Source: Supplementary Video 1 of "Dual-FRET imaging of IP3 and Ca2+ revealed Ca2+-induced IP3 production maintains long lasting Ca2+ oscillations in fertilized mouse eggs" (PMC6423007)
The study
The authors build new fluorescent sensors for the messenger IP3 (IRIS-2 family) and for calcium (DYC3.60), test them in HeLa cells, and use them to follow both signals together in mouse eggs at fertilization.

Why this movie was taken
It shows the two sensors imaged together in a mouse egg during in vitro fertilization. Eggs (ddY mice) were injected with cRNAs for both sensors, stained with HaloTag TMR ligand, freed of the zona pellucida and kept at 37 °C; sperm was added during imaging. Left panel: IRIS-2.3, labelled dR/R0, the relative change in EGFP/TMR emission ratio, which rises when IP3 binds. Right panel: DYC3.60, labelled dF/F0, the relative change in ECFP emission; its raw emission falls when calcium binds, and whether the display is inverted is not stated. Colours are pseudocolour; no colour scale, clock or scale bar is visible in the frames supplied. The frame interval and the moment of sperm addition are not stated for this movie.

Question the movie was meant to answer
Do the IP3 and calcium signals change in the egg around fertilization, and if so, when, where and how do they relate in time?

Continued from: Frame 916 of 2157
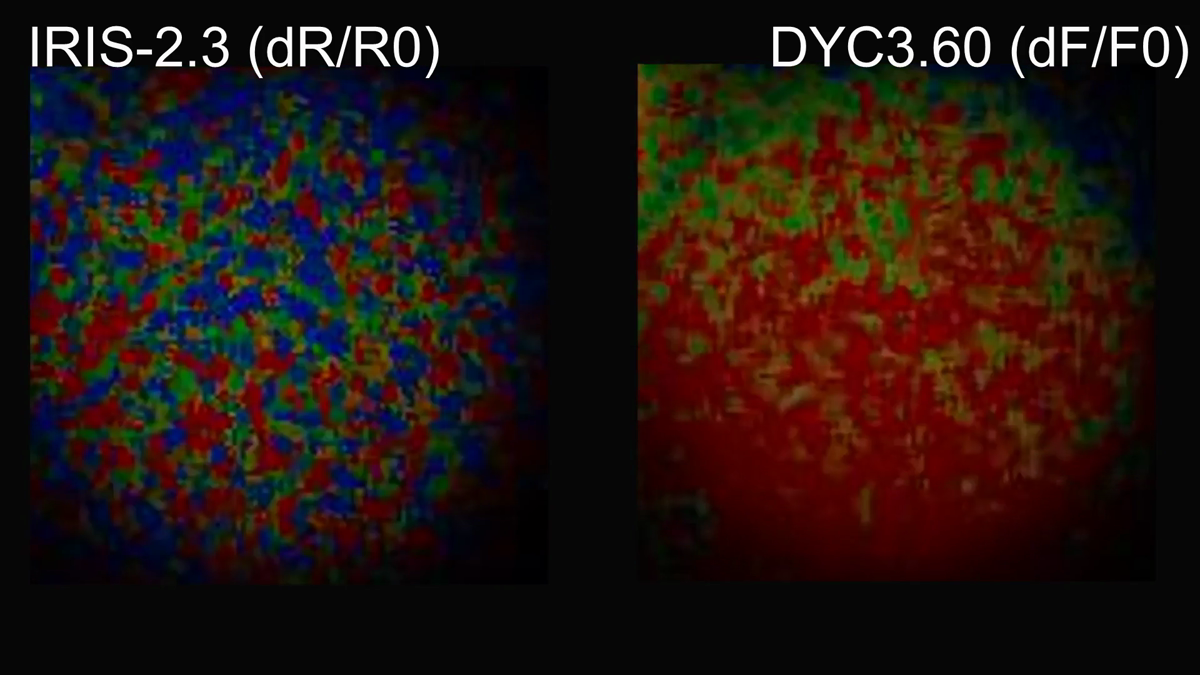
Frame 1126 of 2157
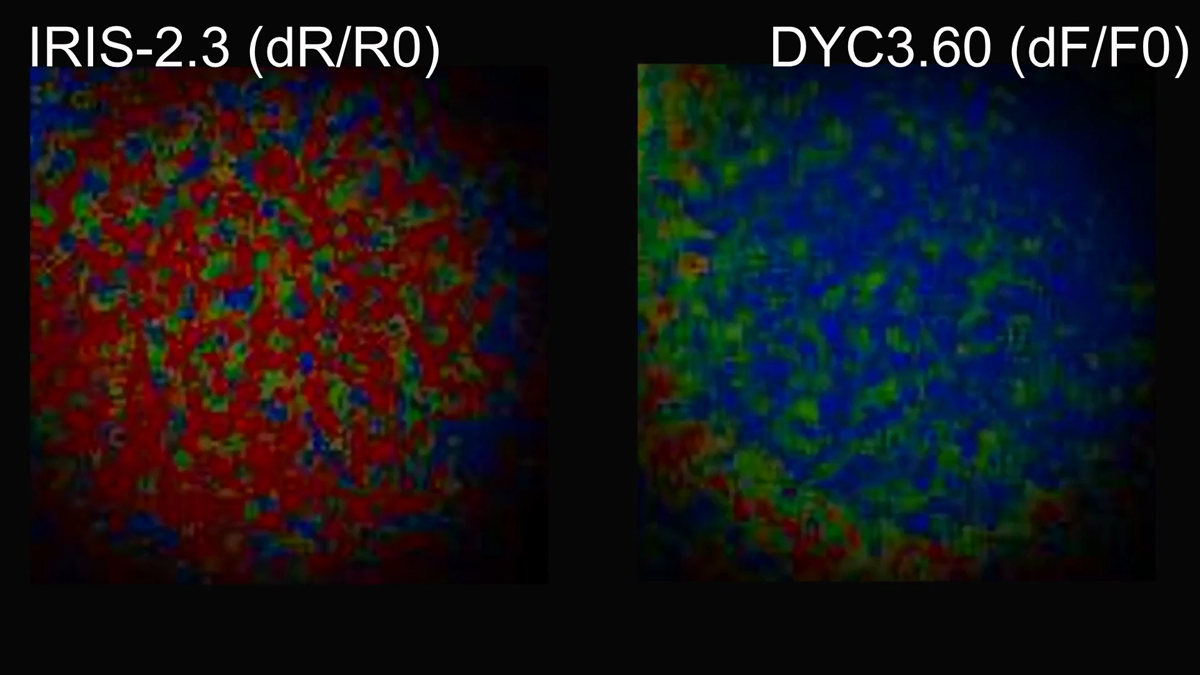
The egg is probably firing its fifth calcium spike, with IP3 receptors again emptying the endoplasmic reticulum regeneratively. DYC3.60 loosens slowly through the pause, the pacemaker-like creep again, then drops across the whole egg in one sampled step. No front is caught. The pauses have lengthened somewhat since the third spike, which would fit slower store refilling or receptor recovery.

IRIS-2.3 jumps in the same step and is about twice as strong as in the fourth spike. Calcium-stimulated phospholipase C, probably the sperm's zeta form, could be making this IP3. DYC3.60 drops as completely in the third spike as in this one, although its display is clipped, yet IRIS-2.3 barely moved then, so a fixed optical leak between the sensors explains the growth poorly. A better guess is that more active phospholipase C is now spread through the cytoplasm.

IRIS-2.3 also climbs slightly, mostly in the first half of the pause, before levelling off. A background rise in IP3 may therefore help bring the egg toward threshold, but the level sample just before the spike shows no final ramp or lead.

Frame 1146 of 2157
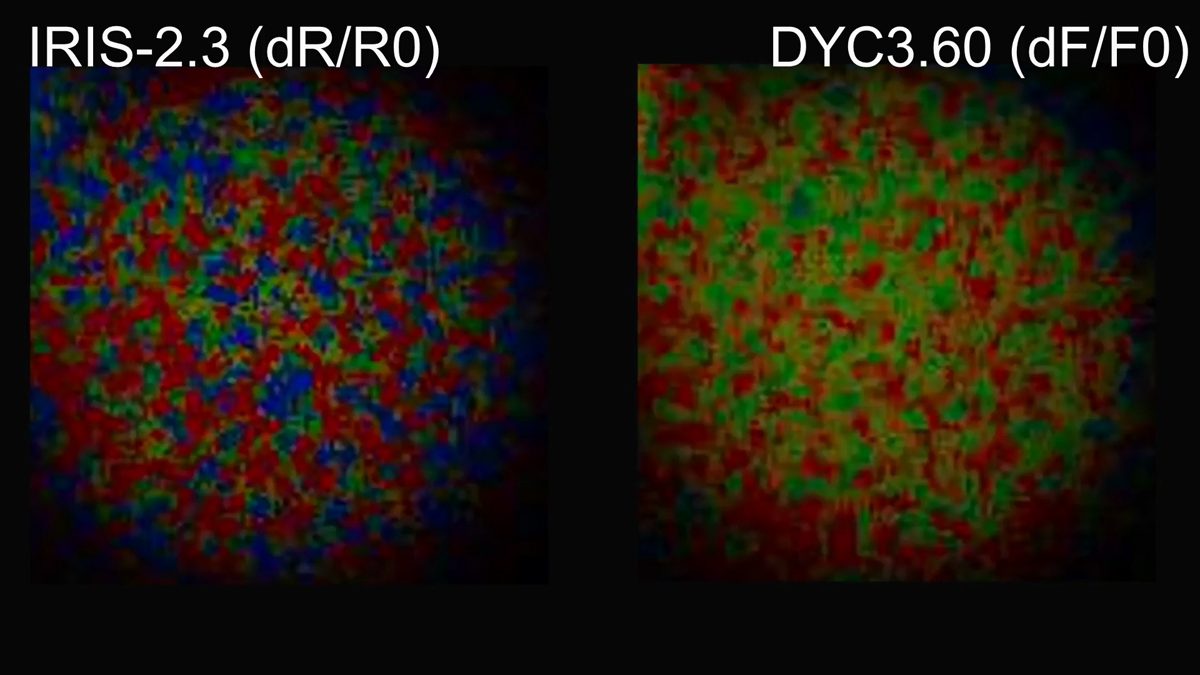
The egg is probably ending its fifth calcium spike, with clearance into the endoplasmic reticulum and across the plasma membrane overtaking release. DYC3.60 creeps partway back, patchily and with no clear recovery front, then covers much of the remaining distance across nearly the whole egg between two samples. It is not yet fully at rest when the interval ends. A slow decline followed by a sudden shut-off has now recurred in every short spike.

IRIS-2.3 stays raised while DYC3.60 is already partway back, and falls clearly only around the abrupt step. Calcium therefore seems to start falling before any large loss of IP3, which suggests that store depletion or receptor inactivation, rather than IP3 running out, begins to close the spike. IP3 would then drop as calcium-stimulated phospholipase C slows and IP3 is metabolised. A clipped display or slow IP3 unbinding from the sensor could produce the same delay. Because the rise lasts several samples, it is not merely a lucky moment within the spike.

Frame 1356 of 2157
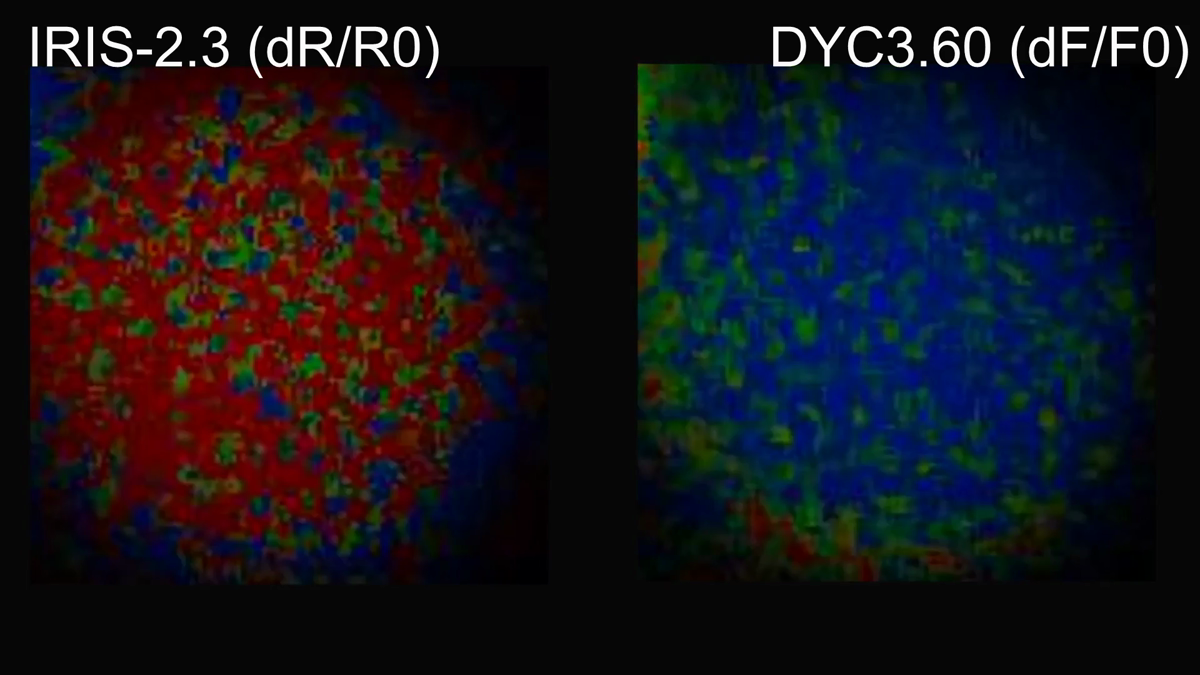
The egg is probably firing its sixth calcium spike, at a fairly regular pace. DYC3.60 completes its return to rest, loosens slowly through the pause, then drops across the whole egg in one sampled step. The recurring creep fits calcium leaking up until IP3 receptors are sensitive enough to fire together. The gap is about the same as the one before, so the pauses have stopped lengthening.

IRIS-2.3 stays level through most of the pause, at a higher level than before the fifth spike, so some IP3 seems to be retained from one cycle to the next. It then rises over most of the egg one sample, about four frames, before DYC3.60 drops, by more than four times its usual sample-to-sample scatter. Taken at face value, a brief burst of IP3 leads the calcium upstroke. In other work uncaging experiments indicate that IP3 production helps drive each upstroke, in a loop with calcium (PMC5891639). The lead could also arise if the two sensors are read one after the other within each time point. Either way the rise is sudden, so slow IP3 build-up alone is unlikely to time the spike. IRIS-2.3 keeps climbing after the drop.

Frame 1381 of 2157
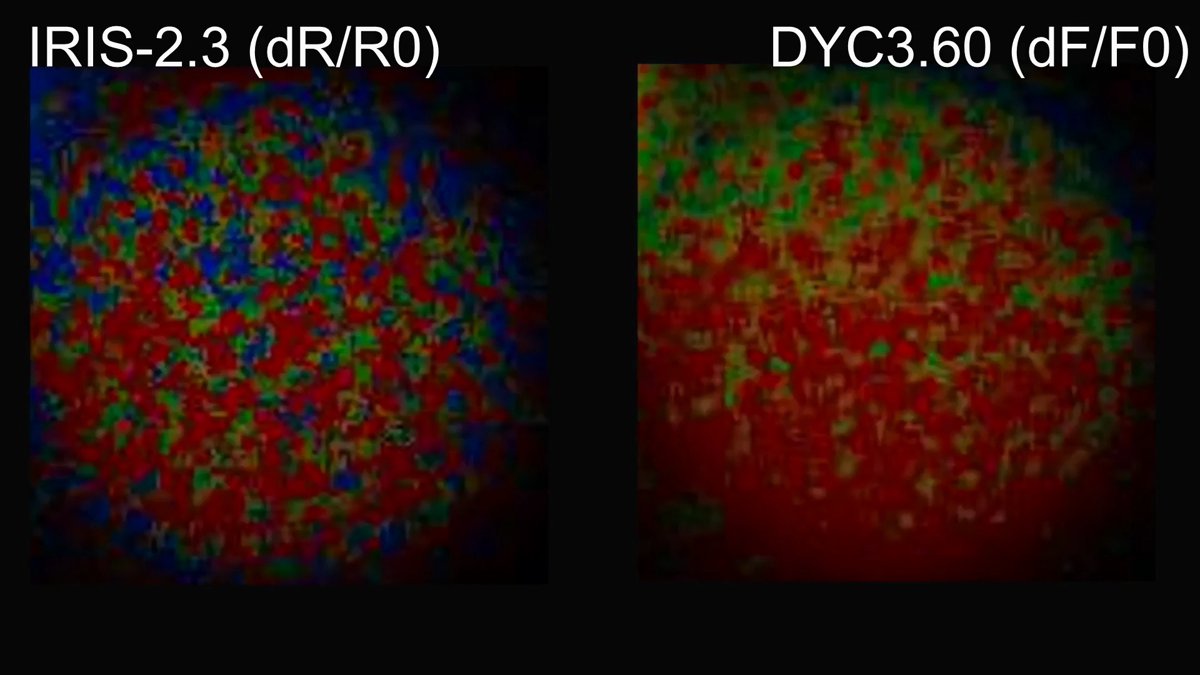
The egg is probably ending its sixth calcium spike, with pumping into the endoplasmic reticulum and export across the plasma membrane outpacing release. DYC3.60 climbs gradually across the cell, then recovers much faster in the last sampled step, repeating the slow-then-abrupt course of earlier spikes. Recovery looks uneven: one side and its rim are nearer rest while the opposite side lags. That leading side was fully displaced at the spike's start but has drawn back sooner in several spikes. IP3 receptors there may close earlier, or its signal may be diluted by a standing offset from egg movement or light from a neighbouring egg. A travelling recovery wave is not shown.

IRIS-2.3 peaks about three samples after the drop, then thins while DYC3.60 is still climbing and is lower again by the end. IP3 therefore falls alongside calcium here rather than only at the final step, as expected if calcium-stimulated phospholipase C slows while enzymes remove IP3. Its peak still comes when calcium is already declining, so loss of IP3 is unlikely to be what first turns calcium around, unless the sensor is slow. It remains above its level before the spike.

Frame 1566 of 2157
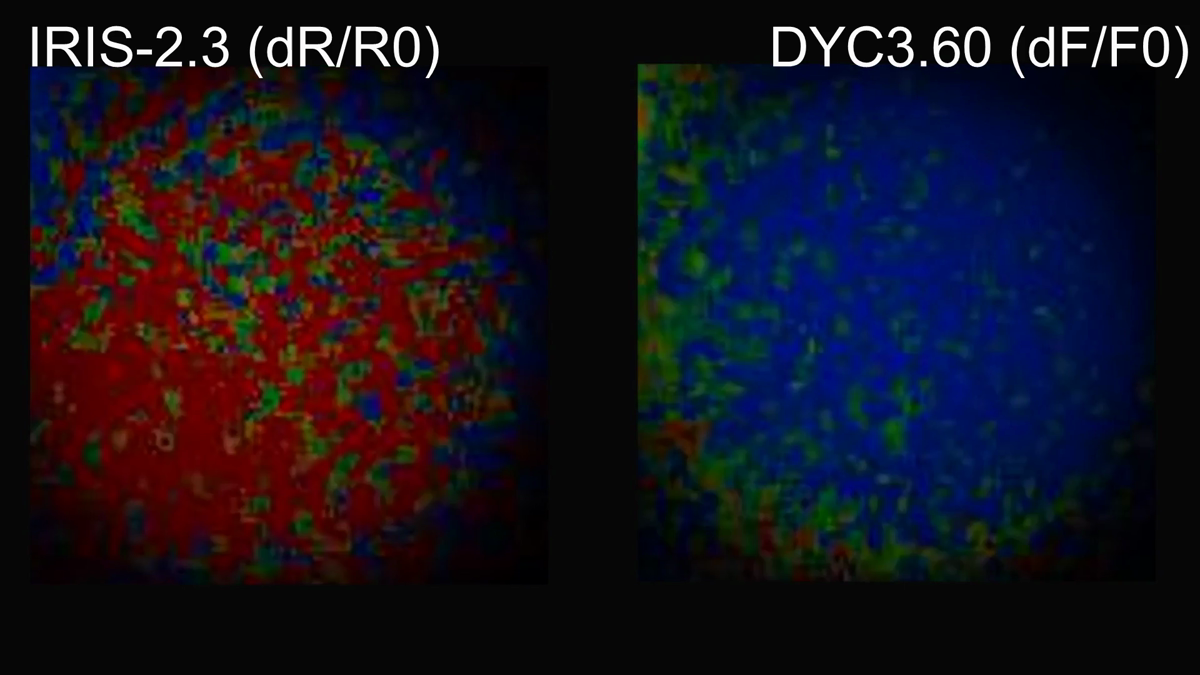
The egg is probably firing its seventh calcium spike, so the fertilization oscillator is still running. DYC3.60 loosens slowly through the pause, a small but steady pacemaker-like creep that has now returned after every spike, then drops across the whole egg in one sampled step. The gap is somewhat shorter than the last two, so stores and receptors are recovering without any slowing.

Just before the drop, at 1553 to 1557, DYC3.60 jumps across the egg in the opposite direction. Taken literally that is calcium dipping before it surges, but a brief contraction or movement of the egg, or donor light leaking from the other sensor, is more likely.

IRIS-2.3 stays level through the pause at a higher plateau than after the fifth spike, then rises in that same pre-drop sample and further with the drop. A lead by IP3 is again suggested, but more weakly than before, and the odd DYC3.60 jump makes an optical or movement cause possible. The denser IRIS-2.3 flank is mostly a standing offset already present in the pause, so it says little about where IP3 is made.

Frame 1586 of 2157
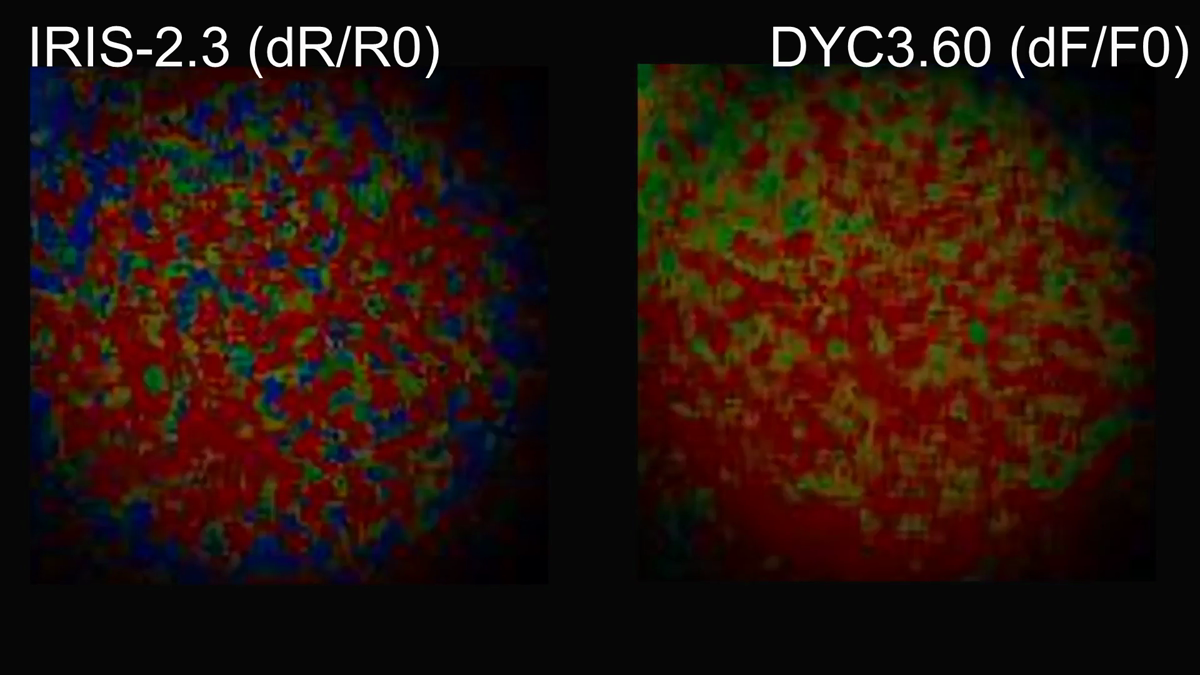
The egg is probably ending its seventh calcium spike, with clearance into the endoplasmic reticulum and across the plasma membrane overtaking release. DYC3.60 creeps back patchily over several samples, then crosses most of the remaining distance to rest in one step and holds. One rim is ahead before that step, as in the sixth spike, although it had been fully displaced at the start. A standing offset on that side explains this at least as well as a recovery wave. The spike lasts about 24 frames, shorter than the sixth, so release is now shutting off sooner.

IRIS-2.3 peaks two or three samples after the drop, while DYC3.60 is already recovering. It then falls through the creep, before the final calcium step, and ends with some elevation left. IP3 therefore peaks slightly after calcium, as expected if calcium-stimulated phospholipase C keeps making it faster than enzymes remove it. Calcium turns around first, which again favours store depletion or receptor inactivation over loss of IP3 as what begins to close the spike. The IP3 decline may help finish it. Slow sensor unbinding could mimic the late peak.

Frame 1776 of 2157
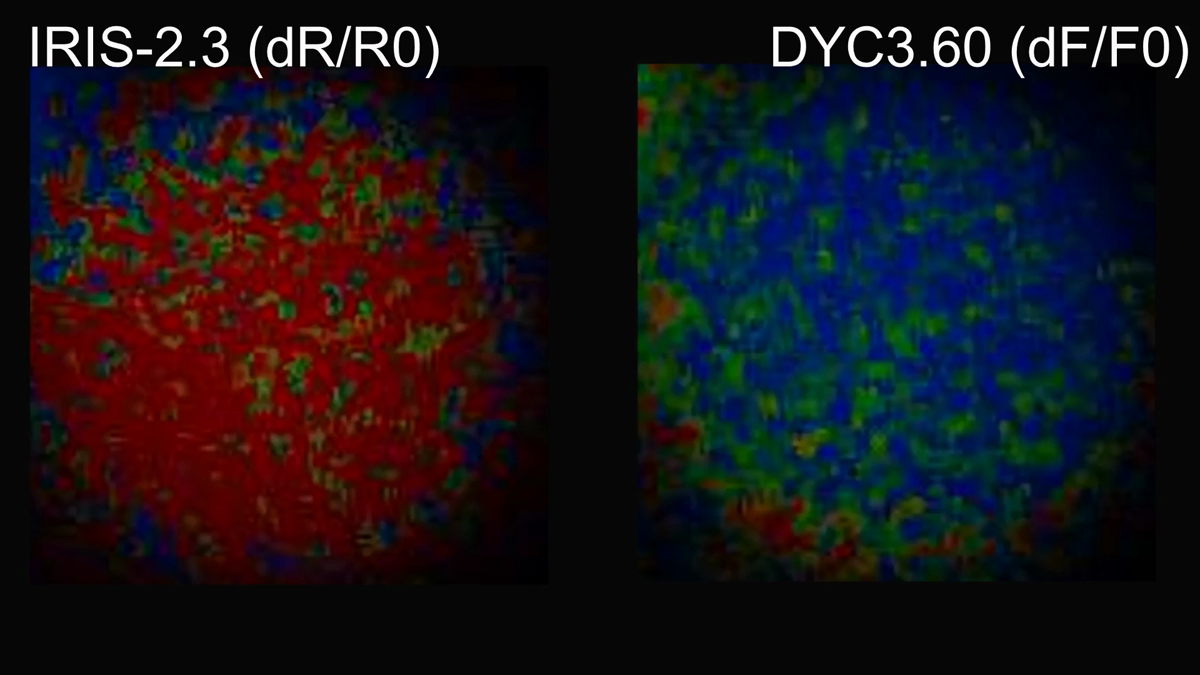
The egg is probably firing its eighth calcium spike, and the last two gaps are nearly equal, suggesting a steady rhythm. DYC3.60 again loosens slowly through the pause, then drops across the whole egg in one sampled step, with no front resolved. Resting calcium rising until IP3 receptors fire together remains the likeliest pacemaker.

IRIS-2.3 settles from the seventh spike and then stays nearly level for the rest of the pause, so no slow, egg-wide IP3 build-up precedes the spike. In the last sample before the drop, however, it jumps over the whole egg by about five times its usual scatter while DYC3.60 is still at rest. It then rises further and is densest two samples after the drop. This is the clearest IP3 lead so far and resembles the sixth spike. A feedback loop in which a little calcium makes IP3 and IP3 releases more calcium would give such a joint ignition, with the IP3 change visible just before the calcium wave. If the IRIS-2.3 images are taken slightly after the DYC3.60 image at each time point, though, IP3 could simply be following within that gap.

The rise is broad; the denser flank was already higher before it.

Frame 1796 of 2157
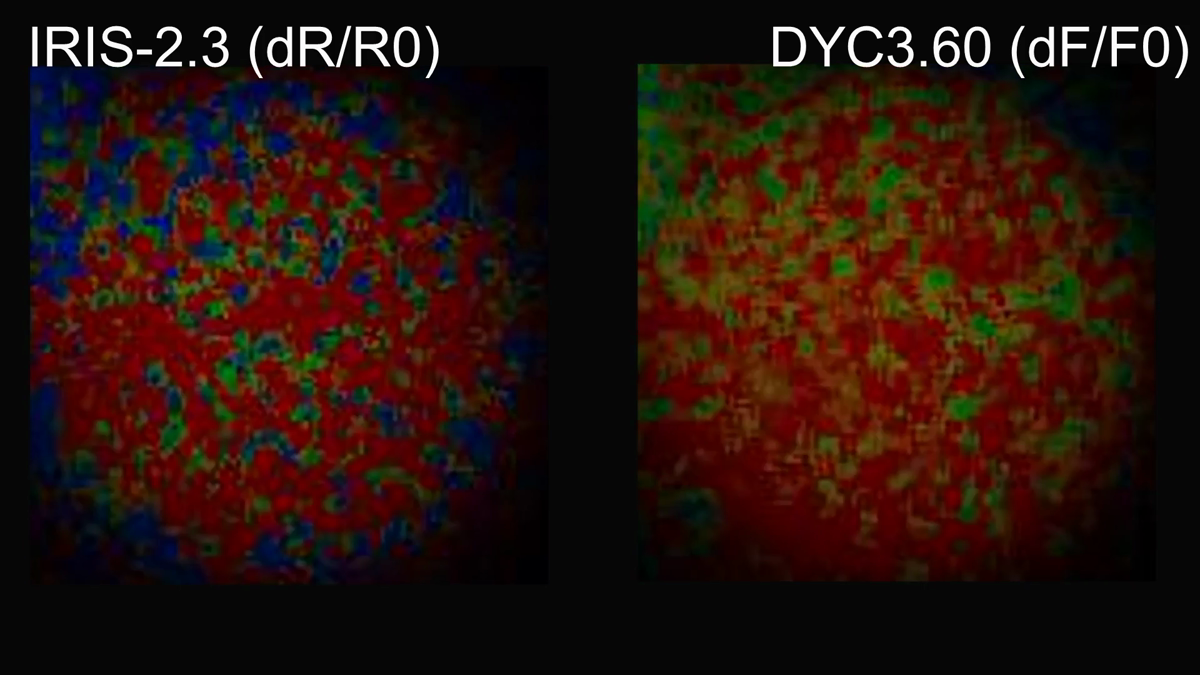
The egg is probably ending its eighth calcium spike, as pumping into the endoplasmic reticulum and export across the plasma membrane overtake release through IP3 receptors. DYC3.60 climbs partway back across the cell, creeps further, then covers most of the remaining distance in one fast step and nearly levels off. The side that looks ahead had been fully displaced at the start and is ahead in most spikes, so it need not mark a recovery wave.

IRIS-2.3 is at its highest as this interval opens, two samples after the calcium drop, when DYC3.60 has already begun to recover. It falls sharply at first and then more slowly, without a step to match DYC3.60's, and remains partly raised once DYC3.60 is near rest. IP3 is therefore probably removed steadily as calcium-stimulated phospholipase C slows, with some outlasting the spike, though slow sensor unbinding could also leave this tail. The late IP3 peak seen in the previous four spikes recurs. Each of those spikes left IRIS-2.3 a little higher, and this one seems to do so again.

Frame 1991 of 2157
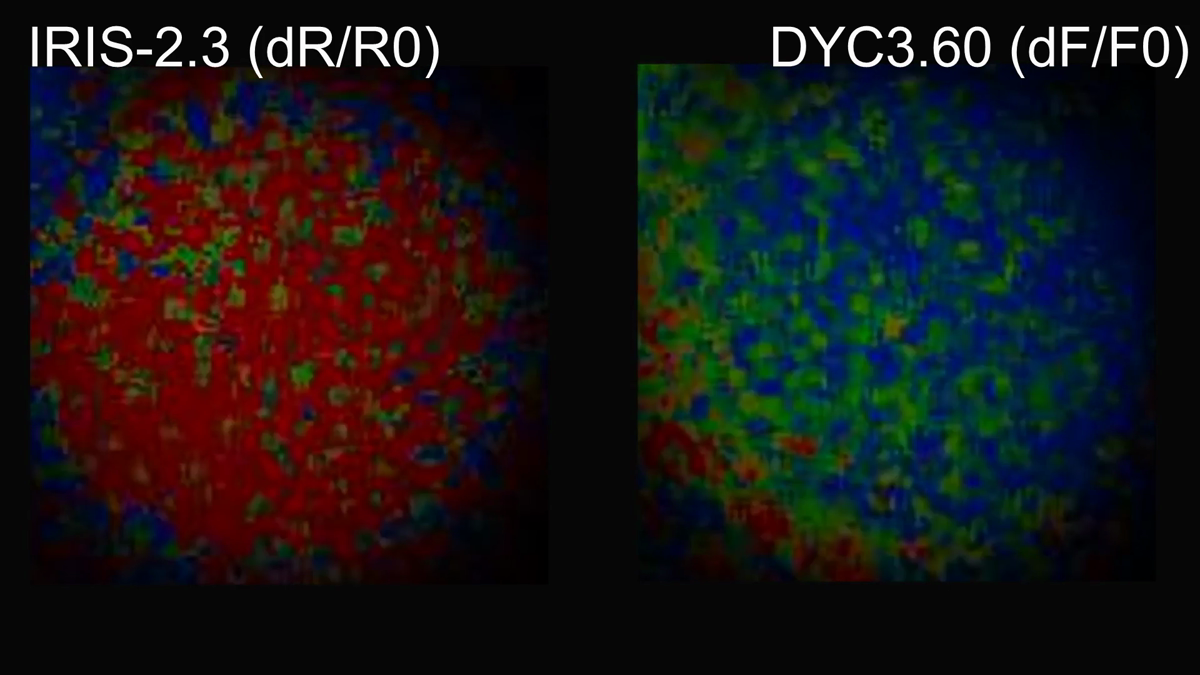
The egg is probably firing its ninth calcium spike, after nearly the same gap as before the eighth, so the oscillator shows no sign of running down. DYC3.60 again loosens slowly through the pause, then a calcium wave is caught partway across the egg at 1977 to 1981. One side is already displaced, the far side is still at rest, and a slanting front lies between; by 1985 the whole egg has followed. This front comes from the side opposite the flank where the first, second and fourth responses began. The start site has therefore moved, as reported for later waves in fertilized mouse eggs (PMC10741559). That fits phospholipase C zeta having spread through the cytoplasm, so that no single point need lead.

IRIS-2.3 falls slowly through the pause, so slow IP3 build-up is again unlikely as the trigger. When the front is halfway, IRIS-2.3 is already raised over the whole egg, including the part calcium has not yet reached. IP3 may have risen throughout the cytoplasm just ahead of the wave, since diffusion alone would hardly outrun it. The two sensors may not be read at the same instant, however, and a fast wave could finish crossing between them.

